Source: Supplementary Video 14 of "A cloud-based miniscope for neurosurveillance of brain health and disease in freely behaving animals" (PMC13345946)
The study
The authors built a head-mounted, remotely operated miniature microscope that images fluorescence, blood volume and blood flow in the brain of freely behaving mice for a day or more, and applied it to healthy mice, seizures and brain tumours.

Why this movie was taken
It covers 24 h of the early period they call tumour initiation (about days 2-3 after inoculation) in one adult female C57BL/6J mouse (M6), imaged through a cranial window after GFP-labelled GL261 mouse glioma cells were injected into the brain. Three panels show the same region: (a) Tum, GFP fluorescence of tumour cells in green; (b) Vasc, intrinsic optical signal under green light, where haemoglobin absorbs and vessels look dark; (c) CBF, cerebral blood flow from laser speckle contrast, blue low to red high, smoothed for display. Images were acquired about every 30 s and averaged over 5 min; the clock (h:min) runs from 00:00 to 23:55. Scale bar 300 µm. A companion movie shows a later phase.

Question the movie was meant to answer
What do the tumour cells, the blood vessels and the local blood flow each do over one day in this early phase?

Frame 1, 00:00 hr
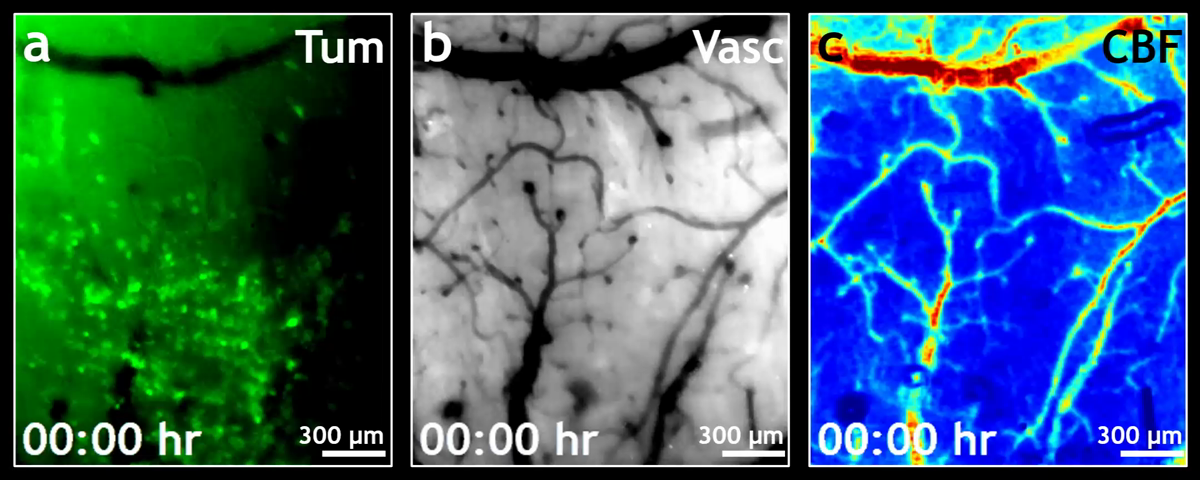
GL261 glioma cells have been seeded into a mouse cortex that still relies on its own blood supply. Pial arterioles normally branch over the surface and dive inward to feed capillaries, and venules return the blood to surface veins. Neurons, glia and vessel-wall cells adjust arteriole calibre to local demand, so flow varies with activity and arousal. The implanted cells must survive, divide or migrate using these vessels before they can provoke new ones, and the day-long recording tests whether cells, vessels and flow change together.

At the start, the tumour is a scattered population rather than a compact mass: GFP marks many separate cells or small clusters around the lower part of the central branching vessel, with few near the large vessel at the top. The diffuse glow is probably out-of-focus fluorescence and tissue background, so it cannot be read as tumour.

The vessels keep an orderly, tapering tree. The central tree is probably venous, its round-ended twigs being venules rising from depth, while the slender, looping vessels are probably arterioles. Relative flow is highest in the large top vessel and parts of the main trunks, and low in the tissue between. The break in the central trunk's flow signal coincides with a ring-like spot, so it need not mean a blockage. I see no obvious tumour-specific vessel tangle yet.

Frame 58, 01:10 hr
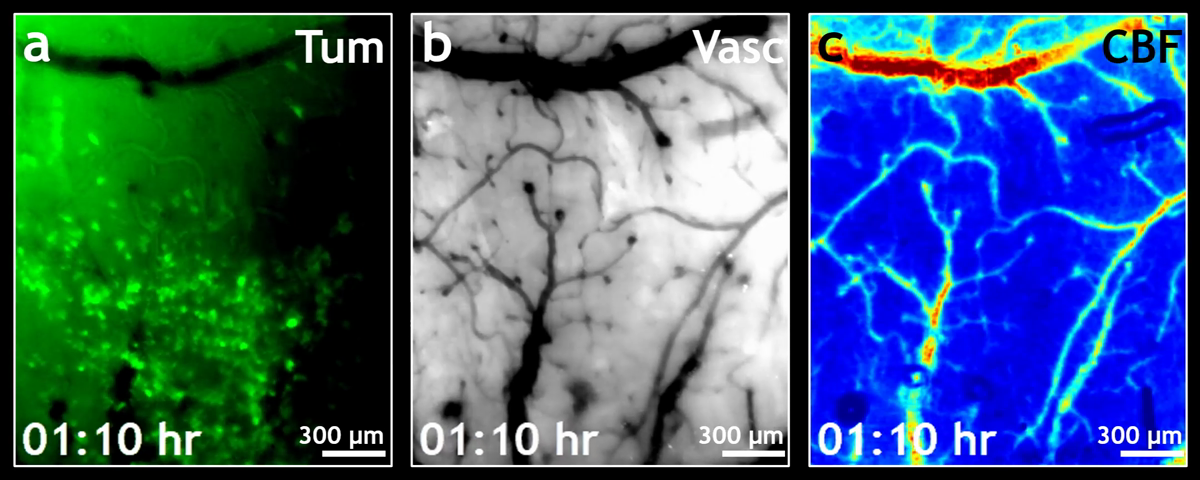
The cortex went through a brief surge in blood supply and then settled. Around 00:10 relative flow rose in arterioles, venules and the tissue between them. At the same time the parenchyma absorbed more green light, meaning more haemoglobin, and the slender surface arterioles looked darker and wider. Flow and blood volume rising together fit arteriolar dilation, which lowers resistance and fills the downstream bed. Motion can also raise the speckle signal, but would not readily explain the added absorption.

By 00:25 the surge was over, with arteriolar flow at or slightly below its starting level and only small variation since. Its reach, well beyond the tumour-cell field, points to a whole-cortex cause. A change in brain state is a good guess, since REM sleep produces large rises like this in other mouse studies, but behaviour is not shown.

The glioma cells remain scattered, with no clear growth or coordinated movement, and the vessel tree keeps its layout. The host vessels still dilate and recover, apparently independently of the tumour.

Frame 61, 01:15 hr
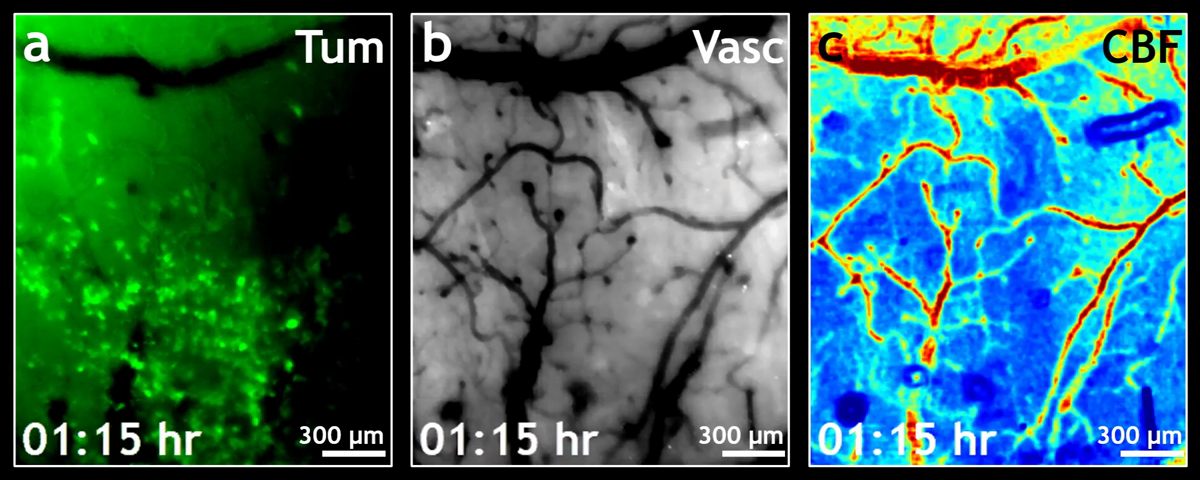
The cortex has entered a second blood-supply surge, about an hour after the first and within a single 5-min sample. The slender looping vessels and the long branch they join widen and darken, while the central branching tree hardly changes calibre although its flow rises. This supports the earlier reading: muscular arterioles actively dilate, and venules passively carry the extra outflow. The tissue between them also absorbs more green light and shows higher flow, so the capillary bed probably holds more blood that is moving faster.

Relaxation of arteriolar smooth muscle across the field would explain this pattern. Its return makes a recurring brain state, such as REM sleep, more likely than a one-off disturbance, though without sleep or CO2 measurements this is still a guess.

The glioma cells keep their scattered arrangement. Flow rises both among them and well beyond them, so the tumour is an unlikely trigger, and host vessels within its territory can still dilate.

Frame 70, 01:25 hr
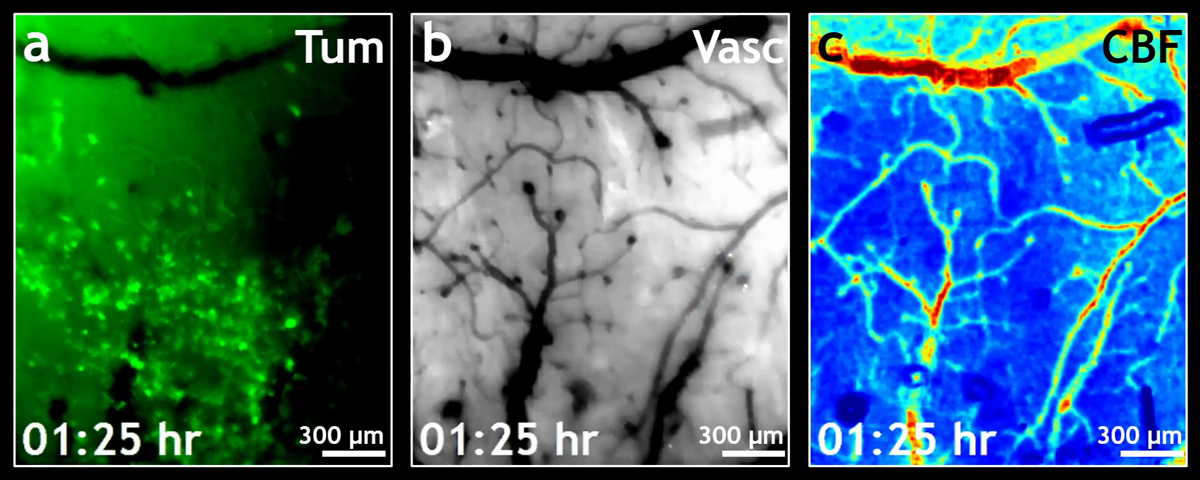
The cortex held this surge across the 01:15 and 01:20 samples, with flow and tissue haemoglobin slightly higher in the second, then shut it off within one 5-min step. By 01:25 the looping arterioles and the long branch are thin and pale, the tissue between absorbs much less green light, and flow has dropped across the field. The central venous tree keeps nearly its full width while carrying less flow.

Arteriolar smooth muscle has probably contracted again, raising resistance and emptying some blood from the capillary bed. In other mouse work, vessels constrict on waking from REM, which could explain the sharp end. However, mouse REM bouts often last only a minute or two, so two raised samples would need a long or repeated bout; another state or CO2 remains possible.

The glioma cells keep their positions. Slightly clearer GFP would be expected as blood absorbs less light, so it is not evidence of growth.

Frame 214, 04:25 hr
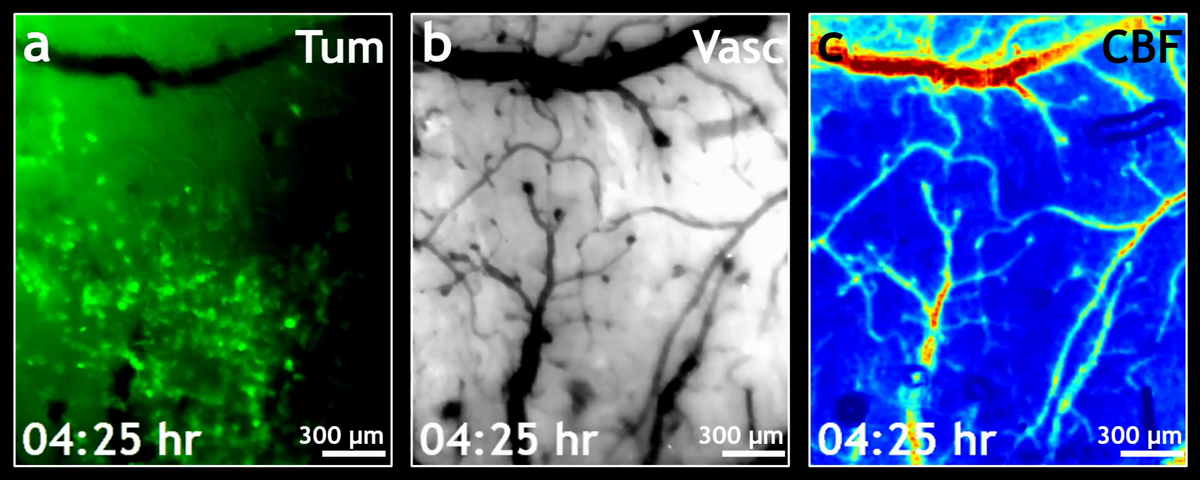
The cortex kept cycling between higher and lower perfusion, with three whole-field rises before ending this interval in a low-flow state. Flow was raised across tissue and vessels at 01:55-02:05, again at 03:20-03:30, and in a single 5-min sample at 04:05. In each, the tissue between vessels absorbed more green light at some point and the looping arterioles filled. Flow at 04:05 was almost three times the resting level, then fell back by 04:10. By 04:25 both flow and tissue haemoglobin are low. These changes extend beyond the tumour-cell field, so shifts in arousal or activity acting through arteriolar tone remain a likely cause.

Flow and blood volume are not locked together, however. At 02:25 the tissue was darker and the looping arterioles fuller than at 03:25, yet flow was lower; at 02:50 flow rose with little filling. Blood speed and vessel filling can change separately, and movement may add to the speckle signal, so the REM explanation should not be extended to every rise.

The glioma cells remain scattered over the same territory, with no clear expansion or directed invasion, and the vessel tree keeps its branching pattern. Three hours shows changing host perfusion, but no visible new vessels.

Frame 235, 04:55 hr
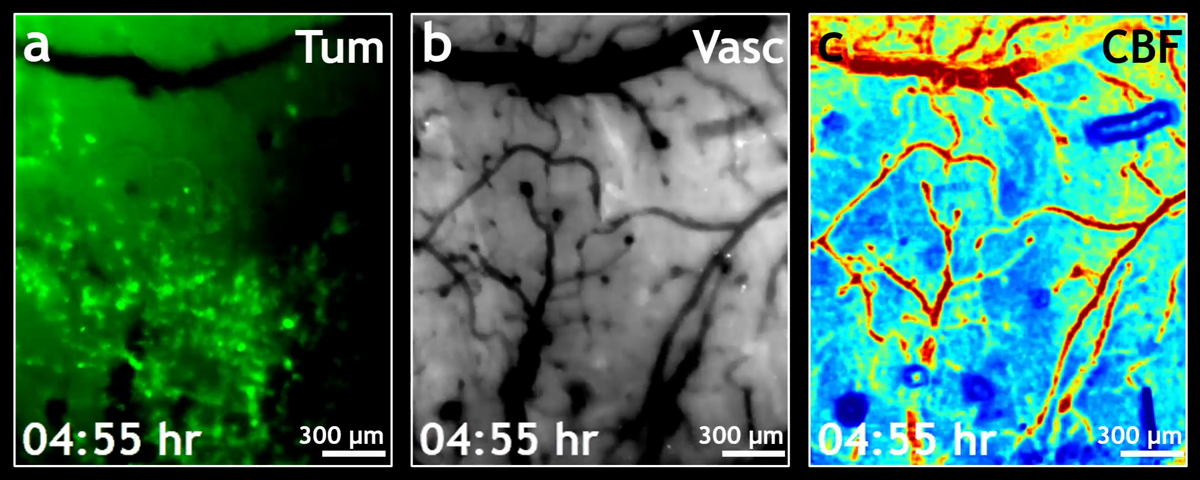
The cortex made one partial perfusion rise, fell back, then built into a full surge. Flow and arteriolar filling rose modestly at 04:30 and sank to a low at 04:40. They then climbed over three samples to 04:55, when the looping arterioles and the long branch are widest and darkest and the tissue between absorbs much more green light. Flow and blood volume are coupled again, so arteriolar smooth muscle probably relaxed and the capillary bed filled, while the central venous tree changed calibre little.

The stepwise climb differs from the abrupt earlier surges. Each sample averages 5 min, so it could mean an animal spending more time in a high-flow state such as REM, or slowly deepening dilation. The ring and other isolated spots stay low in flow throughout, suggesting static overlying material and arguing against camera motion as the main cause.

The glioma cells keep their scattered pattern, and flow also rises well outside their territory, so this remains a host-wide response.

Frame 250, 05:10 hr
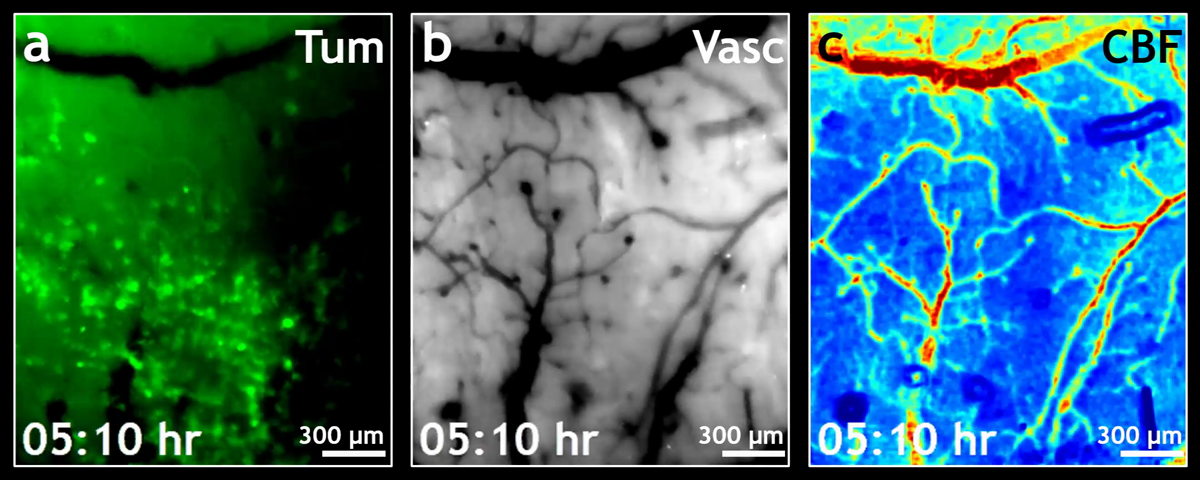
The cortex pushed this surge to a peak at 05:00, one sample beyond 04:55, and then began to shut it down, blood volume before flow. By 05:05 the looping arterioles and the long branch had already become thinner and paler and the tissue between them absorbed less green light, yet tissue flow was almost as high as at the peak. At 05:10 flow dropped by about a third across tissue and vessels as the arterioles narrowed a little more. It is still about twice the resting level, so the surge has not fully ended.

Arteriolar smooth muscle probably contracted first, emptying blood from the bed, while something kept the flow signal up for at least another 5 min. Waking followed by a spell of activity is one guess: constriction would begin to end the surge, and neural demand or movement could hold up the speckle signal. The fall is slower than at 01:25, when volume and flow dropped together.

The central venous tree again kept nearly its full width. The glioma cells hold their scattered positions, and arterioles close to and beyond them constrict alike, so their tone still appears to be under host control.

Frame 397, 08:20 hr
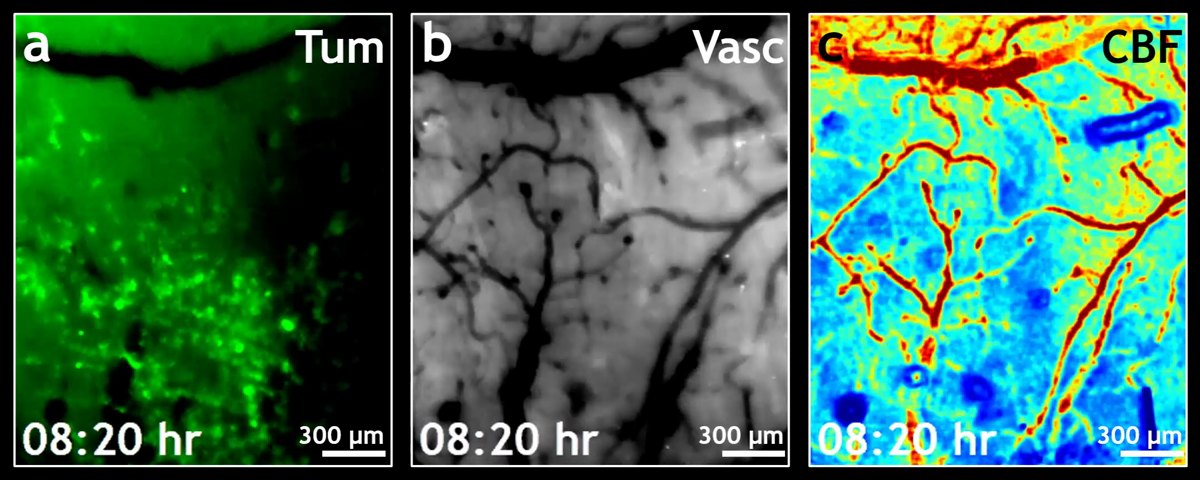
The cortex passed through several rises of different kinds before a strong whole-field surge. From 05:35 to 05:50 tissue flow stood at two to three times the resting level, at first with thin, pale arterioles and filling only toward the end. At 06:40 the arterioles and tissue filled as flow rose; by 06:45 they had paled while flow stayed up. Flow was then low through 07:20, the arterioles slowly refilled, and a single 5-min surge at 07:45 ended in the low-flow state at 07:50. The final surge began by 08:10, and at 08:20 the looping arterioles and the long branch are wide and dark, the tissue absorbs far more green light, and flow is high almost everywhere.

Flow therefore outlasted filling at 06:45, as at 05:05, and rose ahead of it at 05:35. Wakefulness with activity could raise flow over constricted arterioles, and sleep could fill them, with REM giving the surge; these remain guesses, and movement may add to the speckle signal.

The long branch dilates beside a parallel, probably venous, vessel that changes less, again pointing to arteriolar smooth muscle. The glioma cells stay scattered over the same territory, and I see no new vessels after eight hours.

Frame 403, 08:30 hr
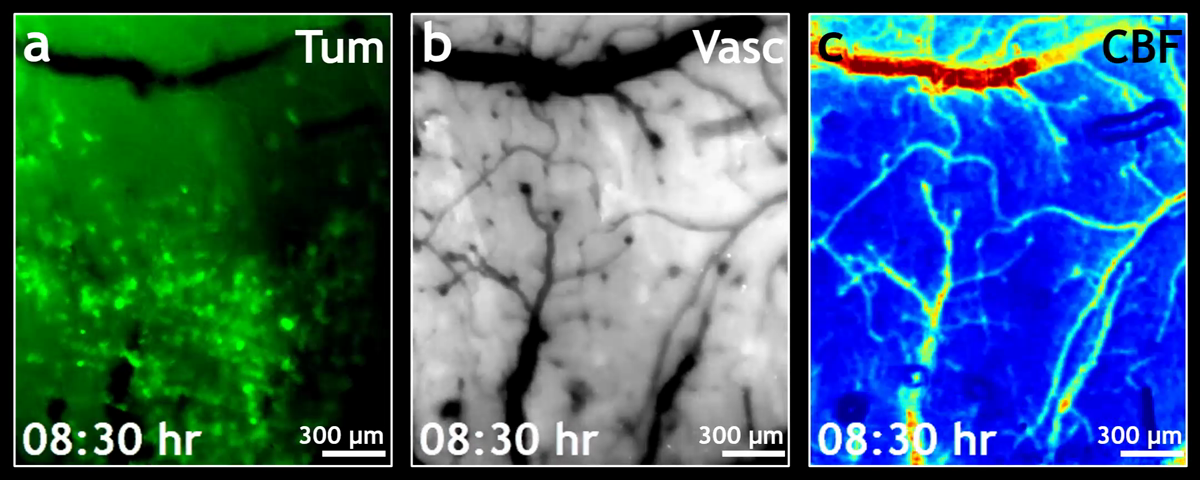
The cortex ended this surge in two downward steps, with flow and blood volume falling together. By 08:25 the looping arterioles and the long branch had narrowed and paled, the tissue between them absorbed less green light, and flow had dropped across the field. By 08:30 the arterioles are thinner still and flow is low almost everywhere except the large top vessel. Arteriolar smooth muscle probably contracted, raising resistance and draining the capillary bed. Because each sample averages 5 min, 08:25 may mix the end of the surge with the low state. Flow does not lag behind volume as it did at 05:05, so surges need not end the same way. Leaving REM or a rise in noradrenaline is a guess.

The upper central venous tree keeps its layout and most of its width but looks paler at 08:30, so venules may also hold less blood as inflow falls. The glioma cells keep their positions while the host vessels around them constrict.

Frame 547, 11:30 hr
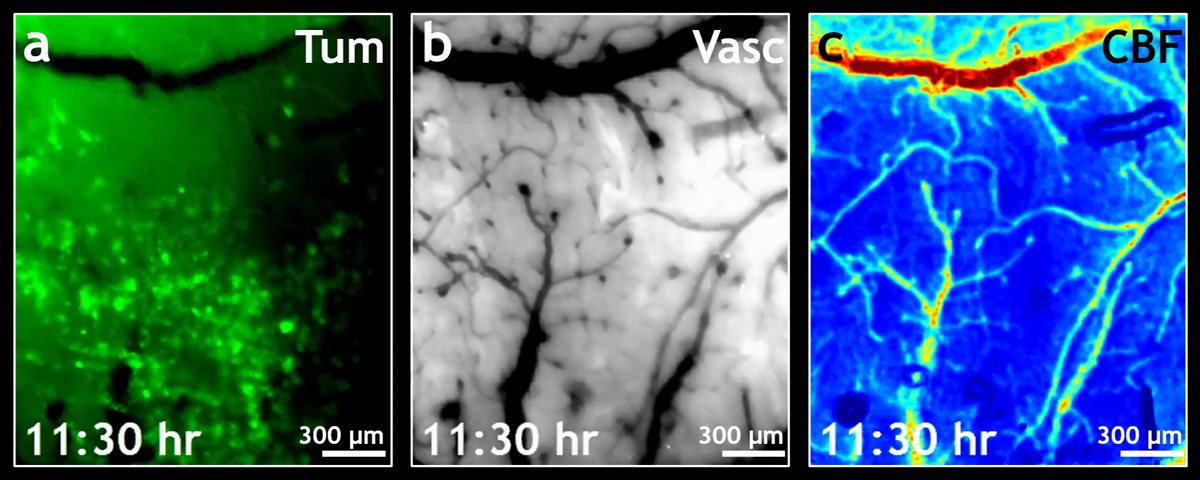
The cortex surged again by 09:00, half an hour after the last surge had ended, and then kept a raised flow over constricted arterioles. At 09:00 the looping arterioles and the long branch were fuller, the tissue absorbed more green light and flow rose across the field, so arteriolar dilation again fits best. By 09:10 the arterioles had thinned and paled, yet tissue flow stayed near twice its resting level until 09:25. Smaller rises followed at 10:00 and 10:30-10:35, and another filled surge at 11:15-11:25. At 11:30 the arterioles are thin again while flow is still easing down.

Flow outlasts filling here for longer than at 05:05. A spell of wakefulness after sleep is a reasonable guess, with constricted arterioles but continuing neural demand, or movement raising the speckle signal.

The apparent flow along one arm of the large top vessel switches between neighbouring samples, as it has since the first hours, so I do not read it as blood being rerouted.

Diffuse GFP glow has begun to rise, among the glioma cells and in the tumour-poor tissue toward the top vessel alike, so it is not evidence of growth. Faint cells around the outer vessel pair are easier to see. I see no new vessels.

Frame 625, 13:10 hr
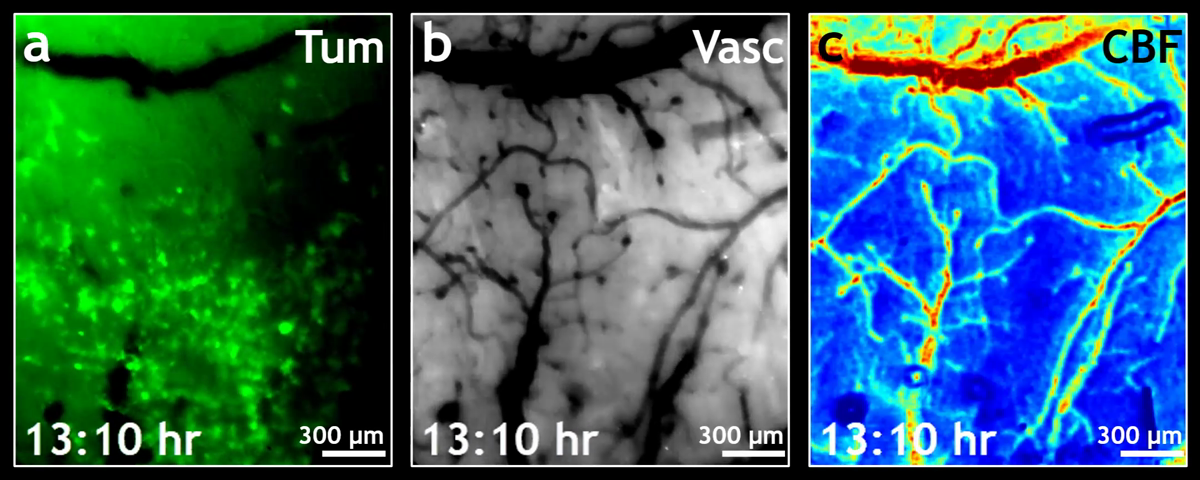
The cortex stayed in a low-flow state for about an hour, then produced two rises of opposite character. Flow rested from 11:40 to 12:30. It then climbed from 12:35 to a peak at 12:45, more than twice the resting level, while the looping arterioles filled only a little and the tissue darkened moderately, and was back at rest by 12:50. At 13:10 these arterioles and the long branch are much wider and darker and the tissue absorbs far more green light, with flow up in the arterioles, the central venous tree and the tissue, but less than at 12:45.

The second event therefore holds more blood with a smaller flow rise. Relaxed arteriolar smooth muscle explains it best; the first may owe more to faster blood, neural demand or movement. Arousal at 12:45 followed by sleep at 13:10 would fit, but is a guess, and a 5-min average containing only part of a surge could also lower its flow. Parenchymal flow at 13:10 rises most around the large top vessel.

The central tree darkens with little widening apart from its round-ended twig. The glioma cells remain scattered without clear growth, and arterioles above and beside them still dilate.

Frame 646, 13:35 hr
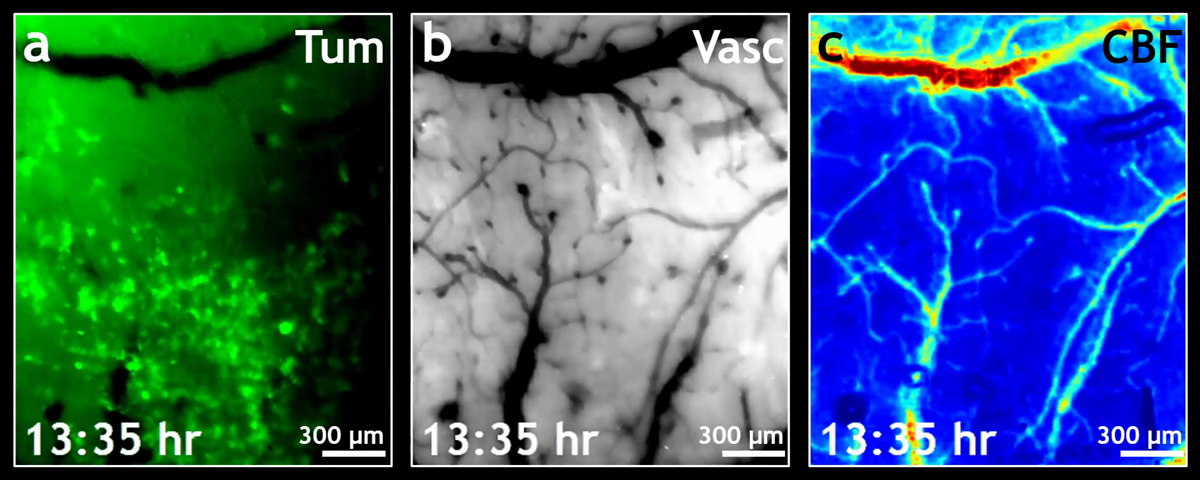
The cortex ended the 13:10 surge within one sample, made a smaller rebound, then returned to low perfusion. By 13:15 the looping arterioles and the long branch had narrowed and paled, the tissue absorbed less green light, and flow fell across the field. At 13:25 these arterioles refilled partly and flow rose in them, in the central venous tree and around the large top vessel, but by 13:30 both changes had reversed.

Arteriolar smooth muscle probably contracted, relaxed briefly, then contracted again. Because flow and filling rose together, movement alone is a poor explanation for the rebound. A short REM return after a brief awakening could produce it, as could a short surge diluted by 5-min averaging; both are guesses.

The central venous tree keeps nearly its full width while carrying less flow, so reduced inflow explains the decline better than venous narrowing. The glioma cells hold their positions while nearby arterioles follow the field-wide rhythm.

